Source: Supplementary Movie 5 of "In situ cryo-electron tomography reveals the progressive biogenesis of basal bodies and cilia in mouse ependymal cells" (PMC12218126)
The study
The authors culture ependymal cells from the brains of newborn wild-type (C57BL/6J) mice and remove serum so that they differentiate into cells carrying many motile cilia. They study, mainly by cryo-electron tomography, how basal bodies and cilia are built, comparing early (day 3) with later (day 10) cultures.

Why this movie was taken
It is part of a live-imaging set that looks at ciliary motility in cilia of different ages and lengths. This one shows living cells at day 10 after serum removal; companion movies show day-3 cells. Cells were stained with SiR-tubulin, a live dye for microtubules, shown here in greyscale (bright = labelled microtubules, including those of the cilia). Single panel, spinning disk confocal, 60x objective, 37 °C. One frame every 50 ms; 100 frames, so about 5 s if none were skipped. Scale bar 5 µm. No clock is printed.

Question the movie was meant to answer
Do the cilia of day-10 cells move, and if so, in what pattern, how fast, in which directions, and how do neighbouring cilia compare with each other?

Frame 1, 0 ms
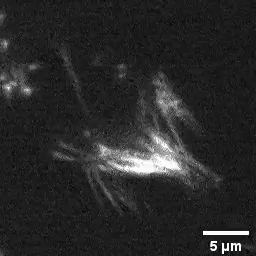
A day-10 ependymal cell carries a tuft of motile cilia, each an axoneme of nine microtubule doublets, normally around a central pair, growing from a basal body docked at the apical membrane. Dynein arms use ATP to slide neighbouring doublets; because the doublets are anchored at the base and cross-linked, sliding becomes bending. In the brain ventricle, such tufts beat together to move cerebrospinal fluid, with basal-body orientation setting the stroke direction. The movie asks whether these older cilia beat, how fast, and whether neighbours agree.

The cell has already built long axonemes: SiR-tubulin picks out separable filaments with visible lengths of about 6-8 µm, minimum values because cilia can leave the optical section. Many cilia lie overlapped in a dense bundle, while others splay from both its ends at different angles, so the tuft is not uniformly aligned at this instant. That could reflect different beat phases, different basal-body orientations, or cilia lying passively against one another. The separate bright spots are probably cilia cut in cross-section or labelled material near the cell surface. One frame cannot establish beating. In other work, ependymal cilia often exceed 10 Hz at 37 °C, so 50 ms sampling could under-sample fast strokes.

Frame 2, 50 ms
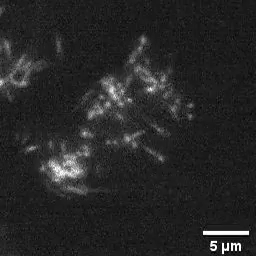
The cilia are beating: within 50 ms the tuft has completely rearranged, far too fast for growth or disassembly of axonemes. The dense bundle that lay lengthwise in the optical section is gone, replaced by short rods and spots and a compact cluster beyond its former left end. Dynein-driven bending has probably swung many axonemes steeply through the section, so the shorter segments are not shorter cilia. A small spot between these groups stays almost in place, which argues against drift or a focus jump of the whole cell; it may be near a ciliary base or be immobile material.

In the separate group at the upper left, spots have become short rods and a loop-like outline, supporting the idea that most were cilia seen in cross-section, and showing that this group moves too. The varied orientations suggest that neighbours are not all in phase. Individual cilia cannot be matched between frames, so stroke direction and frequency remain unknown.

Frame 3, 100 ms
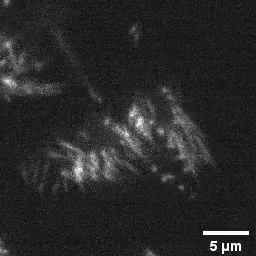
The tuft keeps beating and has recast itself again, this time into order: the rods and compact cluster of 50 ms have given way to roughly parallel cilia, so many axonemes now lie along the optical section. Nearest neighbours share an angle, and that angle turns gradually across the tuft, from steep at one end to oblique at the other. This suggests local coordination, probably through shared fluid forces, with a phase offset across the cell; a gradient in basal-body orientation could give the same fan.

Several ribbons are about 1 µm wide, far broader than one axoneme, so they are either cilia swinging sideways during the exposure or several cilia moving together. The neighbouring group has also swung, now sending out a bundle about 6 µm long, at a different angle from the main tuft.

The spot earlier taken as nearly stationary has faded to a faint smear, so it is not a reliable fixed reference. Stroke direction and frequency remain unresolved.

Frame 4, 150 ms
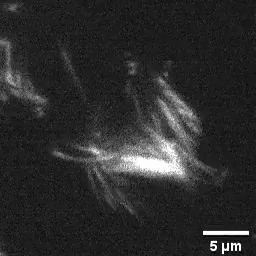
The main tuft has gathered many axonemes back into one plane: the parallel ribbons of 100 ms have given way to a dense bundle 7-8 µm long, with cilia splaying from both ends. It is bright probably because overlapping axonemes lie flat in the section, not because microtubules were added. Haze along one flank fits cilia sweeping during the exposure.

This broadly repeats the 0 ms arrangement, the first hint of a cycle. If the return is real, one beat per 150 ms gives about 6.7 Hz and two give about 13 Hz; faster rates could also alias to this, so one recurrence cannot decide.

Neighbours do not move as one. Cilia at the right edge remain oblique, while those at the left end cross at widely different angles, some curved. This limits the coordination inferred at 100 ms: it is local or transient. The neighbouring group has also changed, its straight bundle replaced by bent, oblique cilia.

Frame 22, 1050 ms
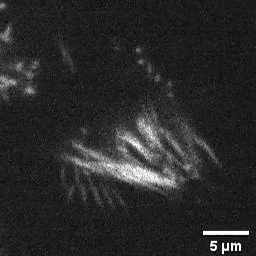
The cilia keep beating a second on, with no sign of tiring: the main tuft has again laid many axonemes flat in the section, as at 0 and 150 ms, after swinging through spot-like cross-sections just beforehand. Flat poses have come back at every third sample, seven times since 0 ms. They are not identical, but they change in order: the bundle narrows while the steep cilia beneath it separate into a neat row. A regular beat gives such a drift when its period is slightly off 150 ms, so the changing poses need not mean an irregular beat. The rate still fits roughly 6.5 or 13.5 Hz.

The bundle now spans about 13 µm, longer than the single cilia measured, so it is probably several cilia overlapping from staggered bases. Thin parallel cilia below it and a row of spots above, each about 1-1.5 µm apart, suggest local alignment of cilia at similar phases.

The neighbouring group shows mainly spots, not the bent lengths of 150 ms, and has not repeated at the tuft's period. The two groups therefore probably keep separate timing. The lone cilium between them has shrunk to a stub and returned to about 8 µm several times, so it beats too. Its angle differs by about 15° between samples, so its swing is not confined to a single line in this view.

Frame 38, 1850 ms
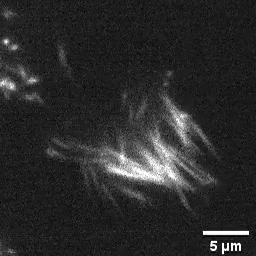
The cell is still beating steadily at nearly two seconds: over many strokes the main tuft has kept its place and its fan of angles, from the nearly lengthwise bundle through oblique cilia to steeper ones at the right edge. That stability suggests basal-body orientation sets the beat planes; in ependymal cells in the brain, the basal foot points in the direction of fluid flow (PMC7840914).

Just before this pose, the outer cilia already lay along the section while central ones were still cut as spots, so timing differs within the tuft. Twelve flat returns since 0 ms give an apparent period of about 154 ms. A similar pose was caught at 300 ms, 1550 ms ago, as expected if ten apparent cycles fit into 31 samples. The beat is therefore regular, and much of the pose change between returns comes from sampling it slightly earlier in the cycle each time. This still allows roughly 6.5 or 13.5 Hz; the faster rate would make the sampled poses run in reverse order, so stroke direction cannot be read.

The neighbouring group again shows spots and short rods as the main tuft lies flat, as at 1050 ms, but in between it did not repeat at the tuft's period. It keeps moving without sharing the tuft's timing.

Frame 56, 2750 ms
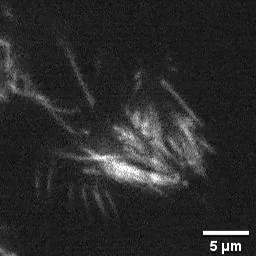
The main tuft is still beating at nearly three seconds, with a close repeat: the dense bundle, the fan of oblique cilia and the row of thin steep cilia beneath it recur almost as they were 150 ms earlier. Basal bodies probably fix these planes, while fluid coupling may hold the relative phases. Timing is still graded: many cilia at the upper right became spots one sample before most of the tuft did. The rate still fits about 6.5 or 13.5 Hz.

The neighbouring group now sends out curved, overlapping cilia spanning about 10 µm toward the tuft, although it showed mostly spots when the tuft held similar poses at 1850 ms and one repeat ago. Its phase relative to the tuft is not fixed, so its rate probably differs or fluctuates.

The lone cilium is now about 8 µm in view after showing only a stub one sample earlier, so it is swinging through the section within 50 ms, like the tuft.

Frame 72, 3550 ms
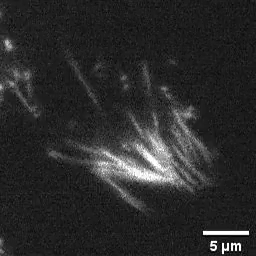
The main tuft is still beating in the same planes after about 3.5 s, with no visible decline, so dynein activity and its ATP supply are holding up. Its cilia again lie flat after two differing poses dominated by cross-sections, and they keep the fan from nearly lengthwise to steep. Twenty-three flat returns since 0 ms keep the mean apparent period at about 154 ms, still either about 6.5 or 13.5 Hz.

Relative timing has begun to drift even though orientation persists. The fair comparison is with 450 and 2000 ms, which catch the same point of the apparent cycle. The bundle and central cilia look much as they did then, but the thin steep cilia that lay beneath the bundle at both times are gone, replaced by a single oblique strand; similar steep cilia appeared one sample earlier instead. The cilia at that end of the tuft have therefore shifted in phase against the rest, by less than one sample. Slightly different natural beat rates with loose fluid coupling could produce this.

The neighbouring group is back to spots and one short straight length, strengthening the view that its phase relative to the tuft varies. The lone cilium is again nearly 8 µm in view.

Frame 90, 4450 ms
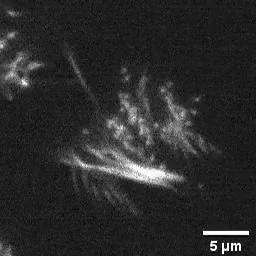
The cell is still beating at about 4.5 s in much the same beat planes, but its subgroups of cilia have shifted in relative timing. The lengthwise cilia again lie flat in a bright bundle about 13 µm long, as they did one repeat earlier, while the central cilia are mostly rows of spots, cut steeply. At 1350 and 2900 ms, the same point of the apparent cycle, the bundle was shorter and thicker and the central cilia lay in view as short or longer rods. The row of thin steep cilia beneath the bundle is present in all three. Lasting directions with wandering phase would fit stable basal-body orientation and loose fluid coupling.

Across the tuft the apparent period averages about 155 ms, or 6.5 Hz, with the lengthwise cilia repeating slightly faster than the central ones. The faster alternative is 13.5 Hz, because 20 Hz sampling folds that rate onto 6.5 Hz. It cannot be dismissed: in other work, cultured mouse ependymal cilia beat at medians of about 14 to 20 Hz (PMC10924229).

The neighbouring group shows short, bent lengths at mixed angles, again not tied to the tuft's pose. The lone cilium is about 7-8 µm in view.

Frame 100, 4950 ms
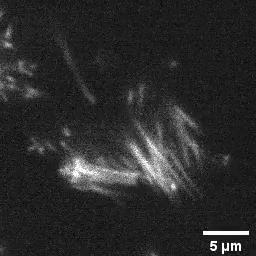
The cell is still beating at the end of the recording, and its subgroups take turns. One sample ago the lengthwise cilia lay flat in a 13 µm bundle while the central cilia were cut as spots. Now the central and right-hand cilia lie flat as parallel oblique rods up to about 8 µm long, and only the left part of the bundle remains. At 1850 and 3400 ms, the same point of the apparent cycle, bundle and central cilia lay flat together. The offset is therefore new: since the start, the lengthwise cilia have shifted against the central ones by roughly 0.1-0.2 of an apparent cycle, less than one 50 ms sample. Whether they now lead or lag depends on the unresolved beat rate.

The lone cilium, again about 8 µm in view, had nearly vanished one sample earlier, so it is beating through the section rather than lying passive. The neighbouring group is back to spots and short rods.

Over 5 s, beating never stopped and beat planes largely persisted, probably set by basal bodies, while timing was only loosely shared. Rate stays ambiguous, 6.5 or 13.5 Hz, and stroke direction unresolved.

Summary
Each motile cilium bends when ATP-driven dynein arms slide neighbouring microtubule doublets along an axoneme anchored to its basal body. In these living day-10 cells, that machinery ran throughout the 5 s recording without visible decline. At 0 ms the main tuft lay as a dense bundle. By 50 ms it had become mostly rods and spots, and by 100 ms oblique, nearly parallel cilia. It was flat again at 150 ms. This return recurred at almost every third sample to the end, one apparent cycle per 155 ms. Because ten such cycles nearly fill 31 samples, similar poses come back every 1550 ms, and frames put in cycle order form one smooth sweep: the tuft is a fairly regular beater. Flat poses near 1850, 2750 and 3550 ms kept a fan of angles from nearly lengthwise to steep, so beat planes persisted, probably set by basal-body orientation. Timing was shared more loosely: at 4450 ms the bundle lay flat while central cilia were cut as spots, and at 4950 ms the central cilia lay flat while the bundle had shortened. A neighbouring group kept moving but showed no repeat at the tuft's period. Visible lengths reached about 8 µm.

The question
Partly answered. The cilia clearly move: 0, 50, 100 and 150 ms show it, and it never stopped. The pattern is a repeating swing through the optical section in persistent planes, fanned across the tuft, with one flat phase per apparent cycle and no sign of alternate flat poses that would imply half the rate. The apparent rate is 6.5 Hz, but 50 ms sampling cannot exclude 13.5 Hz, or even 26.5 Hz if exposures were very short. Published rates make the faster values plausible: medians of about 14 to 20 Hz in cultured mouse ependymal cells (PMC10924229) and about 34 Hz in mouse brain slices at 37 °C (PMC9178357). Effective-stroke direction is unresolved. Nearby cilia often share an angle (100, 1850, 3550 ms) but not always timing (4450, 4950 ms). This movie alone compares no ages. A companion movie of long day-3 cilia also shows beating, with a less clear repeat, but it is a different cell sampled every 60 ms.

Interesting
First, cilia keep a graded fan of beat planes (100, 1850, 3550 ms). This could mean incomplete rotational alignment of basal bodies, or tufts of adjoining cells, since membranes are unlabelled. The fan is fairly certain, its cause is not. Staining basal feet and cell borders after imaging would test it.

Second, subgroups change relative timing while their planes persist. Comparing only frames at the same point of the apparent cycle (1850, 3400 and 4950 ms), the bundle and central cilia first lay flat together and then did not; the lengthwise cilia shifted by about 0.1-0.2 cycle over 5 s. I am fairly sure of this drift, less sure of its cause: slightly different natural rates with weak fluid coupling, or cilia of two cells. Imaging at 200 frames per second or more, then raising medium viscosity, would test coupling.

Third, a lone cilium between the groups, with about 8 µm in view (3550, 4950 ms), lengthens and shrinks with the tuft's apparent rhythm, whereas the neighbouring group does not share it. It may therefore belong to the tuft's cell or be entrained by its flow. Its angle varies by about 15-20° between samples, so a single fixed beat plane is not shown. Membrane labelling and fast volumetric imaging would identify its cell and its path.

